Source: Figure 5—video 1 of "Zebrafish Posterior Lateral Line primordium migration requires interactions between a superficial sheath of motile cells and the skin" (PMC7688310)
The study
The primordium is a group of about 100–150 cells that migrates along the side of the zebrafish embryo, in a channel between the somites below and the skin above. The authors film the shapes and protrusions of its cells in living, anaesthetised embryos and test how they depend on signalling and on the overlying skin.

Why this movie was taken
It belongs to the skin-removal experiments. The skin over the primordium was taken off with a tungsten needle, the embryo was re-embedded in low-melt agarose, and the superficial cells, normally just under the skin, were filmed. Green is LifeAct-Citrine, driven by cxcr4b regulatory elements, which labels F-actin; magenta is lyn-mScarlet, driven by the cldnb promoter, which labels membranes. Single panel, both channels merged; Z-projection of processed Airyscan confocal images. The printed clock runs from 0 to 145 s, with about 30 distinct frames, so about 5 s apart. Scale bar 5 µm. The direction of the embryo's head and tail is not marked.

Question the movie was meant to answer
How do the membrane and F-actin of superficial primordium cells behave over time when the overlying skin is absent?

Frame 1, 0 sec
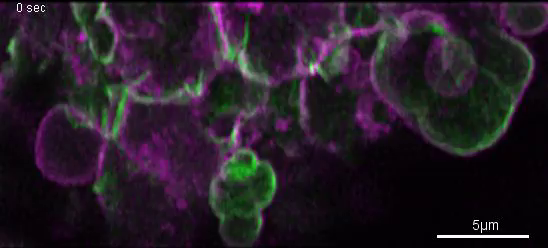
The superficial cells of the primordium appear to be blebbing into the space left by the missing skin. These epithelial-like cells belong to a collective that migrates between somites and skin, and they normally lie pressed beneath the skin. In other migrating tissues, such cells extend flat protrusions in which branched actin polymerization pushes the membrane over a substrate. Blebs form differently: pressure drives membrane outward where it detaches from the actin cortex or where the cortex breaks, then a new cortex assembles and myosin can pull the bleb back. Removing the skin tests whether its contact and confinement shape which behaviour these cells show.

Cell borders rich in lyn-mScarlet and LifeAct still outline joined cells, with straight actin bundles near some junctions, so the epithelium keeps at least part of its organisation. From its free edge bulge rounded protrusions in apparently different states. One, about 4 µm wide, has a smooth membrane with little F-actin, as expected of a newly inflated bleb. The largest, about 9 µm across, is lined by F-actin just inside its membrane, suggesting a rebuilt cortex, although it could be a rounding cell. A smaller, lobed, actin-rich one may be retracting or blebbing repeatedly. Only later frames can establish that order.

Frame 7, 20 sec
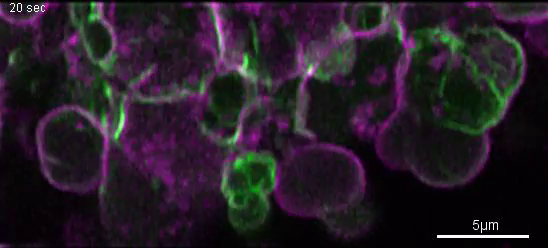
The superficial cells are blebbing actively, and this interval catches new blebs forming. On the largest protrusion, the membrane separates from its F-actin layer between 5 and 10 s and balloons about 3 µm beyond it by 20 s. The new lobe has a lyn-mScarlet rim but little LifeAct, while the old cortex stays behind as an F-actin band across its base, thinned and interrupted on one side. F-actin also appears to peel off the inner flank, where by 15 s it runs inside an edge left rich in lyn-mScarlet, and a second actin-poor swelling starts there by 20 s. Membrane therefore advances ahead of actin, which fits pressure-driven detachment, with cytoplasm probably flowing past or through the weakened cortex, rather than actin polymerization pushing the edge. This supports a rebuilt cortex that is now giving way, though a rounding cell could also bleb like this.

Another actin-poor bleb enters view nearby and reaches about 5 µm across by 20 s. The smooth bleb seen at the start keeps its size while its rim gains some LifeAct, suggesting cortex reassembly. The lobed, actin-rich protrusion shrinks, consistent with retraction, probably by myosin contraction, which is unlabelled here.

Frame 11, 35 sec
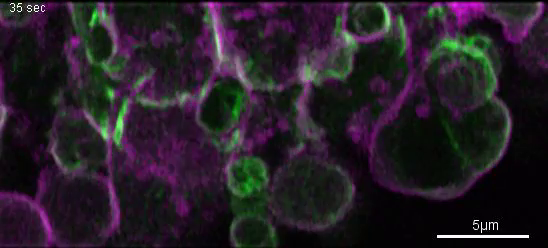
The superficial cells now show most of the bleb cycle, with actin-poor blebs inflating, rebuilding cortex and shrinking within seconds. On the largest protrusion, the new lobe widens to about 7-8 µm, fastest by 25-30 s. The old cortex across its base fades and is gone by 35 s, while F-actin condenses around the shrinking older part, which suggests disassembly plus contraction. An F-actin strand left inside the lobe is probably cortex stranded when membrane detached sideways beyond it. LifeAct then builds along one flank of the lobe, while the opposite flank stays membrane-rich and actin-poor, so the two sides are at different stages. The round, membrane-outlined body in the older part could be a nucleus, a vesicle or an overlapping bleb.

The smooth bleb seen at the start shrinks and wrinkles as an actin-poor bleb inflates beside it from 25 s. Pressure may be finding a fresh weak spot. The lobed, actin-rich protrusion also shrinks while a new lobe appears beyond it, supporting repeated blebbing. Junctional actin bundles persist throughout.

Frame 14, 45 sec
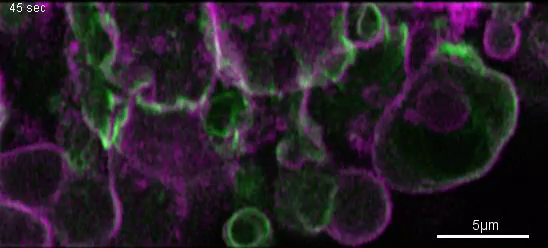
The superficial cells keep transferring volume from ageing blebs into fresh ones. By 40 s, an actin-poor daughter bleb has burst from the side of the round bleb near the largest protrusion. The parent's F-actin rim remains as a partition between them, and by 45 s the parent is smaller and richer in LifeAct. Such fast inflation fits pressure pushing cytoplasm through a local cortical weakness, with contraction of the parent probably helping. On the opposite side of the field, another actin-poor bleb similarly inflates as the wrinkled one collapses.

On the largest protrusion, the stranded actin disperses, probably by disassembly, and the old cortex compacts into a small cap as the notch smooths and both parts merge. LifeAct spreads along the lobe's rim, so a new cortex is forming where membrane advanced. The round body shifts inward, making an internal vesicle likelier than an overlapping bleb.

Below the vanishing actin-rich lobe, its neighbouring bleb gains a complete F-actin ring.

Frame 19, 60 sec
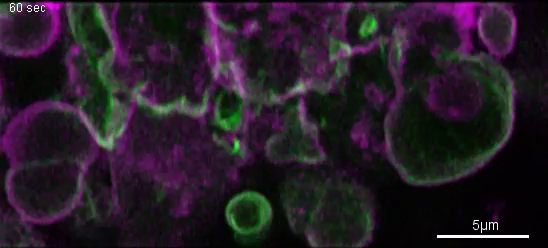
The superficial cells keep cycling, and one bleb now shows the whole birth of a daughter. The smooth, actin-poor bleb on the side opposite the largest protrusion becomes peaked at 50 s, carries a bud about 2 µm wide by 55 s, and has a daughter about 5 µm across by 60 s, while the parent shrinks and rounds. The partition between them carries faint LifeAct and little lyn-mScarlet, so it is probably the parent's old cortex left behind rather than a border between two cells. Such a jump within 5 s fits cytoplasm driven through a weakened cortex. Another actin-poor bleb comes into view above it.

Older blebs are meanwhile maturing. In the largest protrusion, LifeAct now lines even the formerly actin-poor flank, the compact cap disperses, and the body narrows by about 1 µm, suggesting early retraction. The daughter bleb beside it also gains rim F-actin while its partition fades, repeating the earlier replacement of old cortex by new. Junctional actin persists.

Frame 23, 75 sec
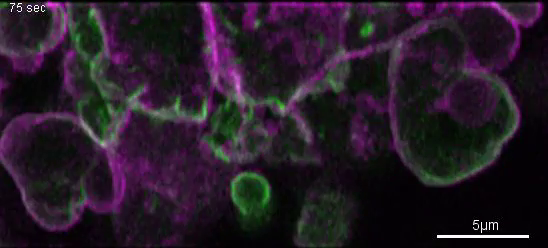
The superficial cells keep replacing older blebs with new ones, and cortex recently rebuilt is already failing elsewhere. In the bleb pair opposite the largest protrusion, the F-actin partition keeps its strength to 70 s, then frays into a broken haze by 75 s as the outer notches flatten, supporting the view that it was old cortex rather than a border between cells. The older lobe shrinks and gains LifeAct, and by 75 s an actin-poor bleb about 2 µm wide has burst from its side, with LifeAct at its base. Contraction there probably drives cytoplasm through a weak spot.

The largest protrusion does not retract. Its tip and width hold steady, LifeAct strengthens on its outer flank, and its pinched neck widens until it shares one outline, about 9 µm long, with the lobe above. Beside that lobe another actin-poor bleb inflates from 65 s to about 3 µm, separated by a thin F-actin arc.

The small bleb's F-actin ring opens on its outer side, with hazy LifeAct beyond: perhaps local cortical breakdown, or tilt out of focus. Some cell borders straighten, which may mean the junctional cortex is holding tension.

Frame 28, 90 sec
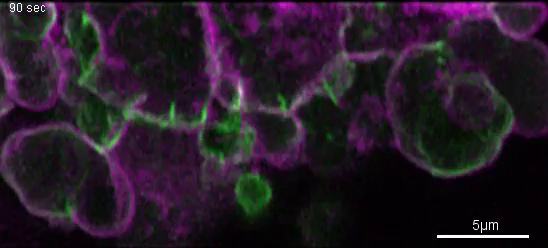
The superficial cells are still moving cytoplasm from contracting blebs into fresh ones, and the cortex rebuilt in the largest protrusion is beginning to fail. Its tip draws back only about 0.4 µm from 75 to 90 s. Its shorter, rounder outline comes mainly from its upper boundary, where the F-actin arc dividing it from its neighbour breaks into puncta at 85–90 s while an actin-poor bleb swells past its side. Cytoplasm is probably being pushed through that failing cortex. On the lower flank, LifeAct and lyn-mScarlet coincide at 80 s, but the LifeAct layer lies about 0.5 µm inside the membrane at 85 s and 0.7 µm at 90 s, so cortex is separating there before any bulge appears.

On the opposite side, an actin-poor daughter about 3 µm wide bursts from an actin-lined bleb by 80 s, lengthens until 85 s, then barely grows. The F-actin left across its base fades as the lobes join. In the bleb pair below, the partition is gone by 80 s and the 2 µm bud widens as the parent's older lobe collapses, leaving F-actin concentrated at the notch. Another lobe appears beside the central junctions by 90 s.

The small F-actin ring closes again by 80 s, then shrinks into a filled disc, so its earlier opening was probably focus rather than cortical breakdown.

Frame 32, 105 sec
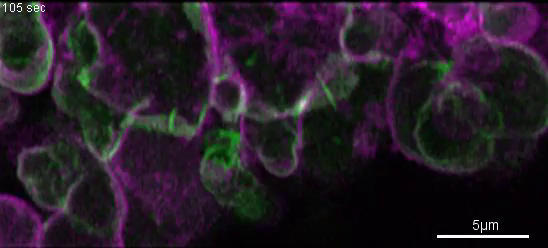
The superficial cells show cortex detaching along most of one protrusion's flank: in the largest protrusion, the F-actin layer already lifting from the lower flank also stands clear of the inner flank by 95 s, and by 105 s it has drawn into a ring 4–5 µm wide around the round body. The membrane outside stays almost in place and loses LifeAct on its inner flank, so the freed layer moves inward without bringing the membrane with it. Contraction of the detached cortex, probably by myosin, fits this best, and it resembles the inward peeling seen on this protrusion when its first lobe inflated. The bleb beside it enlarges and gains a LifeAct rim.

In the pair on the opposite side, the older lobe wrinkles at 95 s, then shrinks quickly into an angular body meshed with F-actin. A border deepens from the actin-rich notch, probably infolding as that lobe contracts, though overlap in projection could contribute. Two membrane-rich, actin-poor blebs appear below from 95 s, but their source is out of view.

Below the central junctions, the actin-rich body gains a LifeAct-lined lobe by 100 s that reaches the small disc, whose own LifeAct then fades.

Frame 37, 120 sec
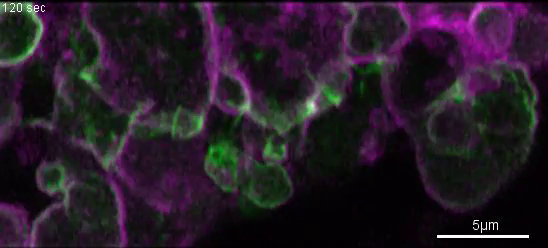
The superficial cells show what follows when cortex gives way over a broad front: the largest protrusion expands again. Between 105 and 110 s an actin-poor bleb about 3.5 µm wide bursts from its lower edge and carries the tip out by about 2.4 µm, still crossed at the base by the detached F-actin layer. That layer fades by 115 s as the bleb broadens into one lobe without advancing further. The remaining F-actin shrinks around the round body, while LifeAct concentrates at the notch. Contraction of the detached layer could have driven this burst. The neighbouring, LifeAct-rich bleb may also supply cytoplasm, but it narrows only slightly, and later; by 120 s its own F-actin is separating from the membrane. Where membrane lost its cortex on the inner flank, an actin-poor lobe about 4 µm wide now swells.

Opposite, the angular, meshed lobe collapses from about 3 to 1.5 µm, mostly by 115 s, while its partner stays round until its outline blurs at 120 s. Below the central junctions, a lobe shrinks to a small actin-rich ring as another appears beyond it at 115 s and gains a fuller LifeAct rim by 120 s, so cortex can rebuild within seconds.

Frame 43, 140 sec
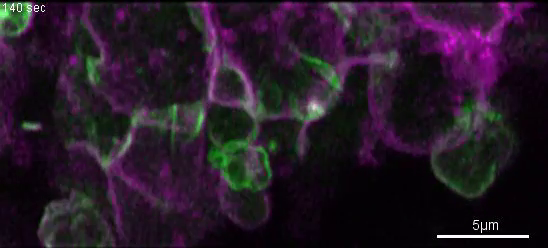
Retraction now dominates the outer lobe of the largest protrusion, while the actin-poor lobe on its inner flank enlarges. The outer lobe shrinks from about 6.5 to 4 µm long, mostly by 130 s, and its neighbour's detached F-actin contracts into an arc and then a small patch as that bleb collapses. The inner lobe widens from about 4 to 5 µm by 130 s and stays poor in LifeAct. LifeAct concentrates at the neck between them and lines the outer lobe, as expected if rebuilt cortex squeezes cytoplasm through the neck into the softer lobe, though focus drift may exaggerate both changes. The round body loses its outline by 130 s; it may have disassembled or left focus.

Elsewhere, the smooth bleb above the central junctions wrinkles and fills with F-actin strands by 130 s. Opposite the largest protrusion, the small collapsed lobe disappears by 135 s, and a bleb that came into view below that pair, now rimmed with LifeAct, wrinkles.

New blebs still form. Below the central junctions, the LifeAct-rich lobes compact, an actin-poor bleb swells above them by 130 s, and another, lyn-mScarlet-rimmed, is clear below by 140 s, probably driven by that contraction. Junctional actin persists.

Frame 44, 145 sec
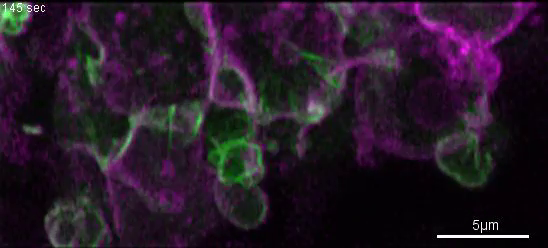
The superficial cells end the movie still retracting older blebs while a recent one rebuilds its cortex. The outer lobe of the largest protrusion narrows from about 4.5 to 3 µm in 5 s, with LifeAct still lining its rim and running inward from its neck. This fits contraction of the rebuilt cortex returning cytoplasm through the neck to the inner, actin-poor lobe, which stays large, although focus could exaggerate the loss. Folded, lyn-mScarlet-rich membrane above the neck may include surplus surface. A faint membrane-outlined body, about 2.5 µm across, appears in that inner lobe; whether it is the earlier round body cannot be told.

Below the central junctions, the LifeAct-rich lobes compact and F-actin strands reach into the actin-poor bleb above, while the bleb below gains a LifeAct rim. The wrinkled bleb on the opposite side also shrinks.

Across 145 s, repeated membrane detachment, cortex rebuilding and retraction show that blebbing continues without skin, while junctional actin persists. Whether skin normally restrains it needs the covered control.

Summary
The superficial primordium cells bleb repeatedly where the skin is missing, while staying joined to one another. Membrane comes away from the F-actin cortex, or cytoplasm breaks through it, and a bleb rich in lyn-mScarlet and poor in LifeAct balloons out within 5–15 s. The old cortex stays across its base, then disperses or condenses. LifeAct builds under the new membrane, and many lined blebs later wrinkle and shrink. Pressure probably drives expansion and myosin retraction, but neither was measured.

The largest protrusion inflated a new lobe from 5 to 35 s and was lined with F-actin by 60 s. Its tip then barely moved until 105 s, while the cortex lifted off one flank from 85 s and drew inward along most of that side by 95–105 s. At 105–110 s a bleb carried the tip out by about 2.4 µm. From 120 s the outer lobe shrank sharply while an actin-poor inner lobe grew behind a LifeAct-rich neck. Elsewhere, daughter blebs burst from older ones at about 40, 60 and 75 s, often as the parent shrank. Junctional F-actin persisted throughout, so the cortical failures were confined mainly to free surfaces.

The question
Without skin, the superficial cells bleb continuously, with membrane advancing ahead of F-actin, cortex reforming and blebs retracting over tens of seconds. The movie answers this descriptive question clearly. The rhythm is near that described for other blebbing cells, which expand for about 10–30 s and retract over 1–2 min (PMC4632591). Detachment and expansion show best at 5–20, 40, 60 and 85–110 s, rebuilt cortex at 45–75 s, and retraction at 120–145 s. I saw no convincing flat, actin-led protrusion at the free edge, although thin sheets could be lost in the projection.

Why they bleb is answered only partly, because this movie has no skin-covered control. In the companion movie taken next to intact skin, cells with the same markers extend flat, spiky, LifeAct-rich protrusions, and I saw no comparable blebbing in the frames sampled over about 5 min. In the healing movie, blebs crowd the uncovered part, while cells already under the returning skin spread flat at the same moment. That favours loss of skin cover over lasting needle injury, but it does not separate missing contact from missing confinement. This movie also cannot show whether the blebs help migration.

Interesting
1. The old cortex left between parent and daughter blebs often vanishes within about 10–20 s (seen from 60 s, frayed at 75 s and gone by 80 s, for example), joining them into one space. In Dictyostelium, too, the old cortex is degraded as a new one forms (PMC12699424). Cells may dismantle it to recycle actin for the new rim. I am confident it disappears, but not how. Photobleached or photoconverted actin, with cofilin reduced, would test this.

2. A daughter often inflates as its parent contracts (40–45, 60, 75 s), and the inner lobe grows as the outer one shrinks (120–130 s), suggesting that local contraction pumps cytoplasm through weak cortex or a neck. I am moderately sure, since focus changes alter apparent size. Volumetric imaging with a myosin reporter, plus local laser ablation or blebbistatin, would test it.

3. Detached F-actin draws in around a membrane-outlined round body in the largest protrusion (85–105 s) before a bleb bursts out within the next 5 s. The body could be a vesicle or a nucleus, and the contracting layer may help cause the expansion. I am confident about the inward movement, but not about identity or cause. Nuclear and endosomal markers would identify the body, and a viability dye would show whether this cell is damaged.

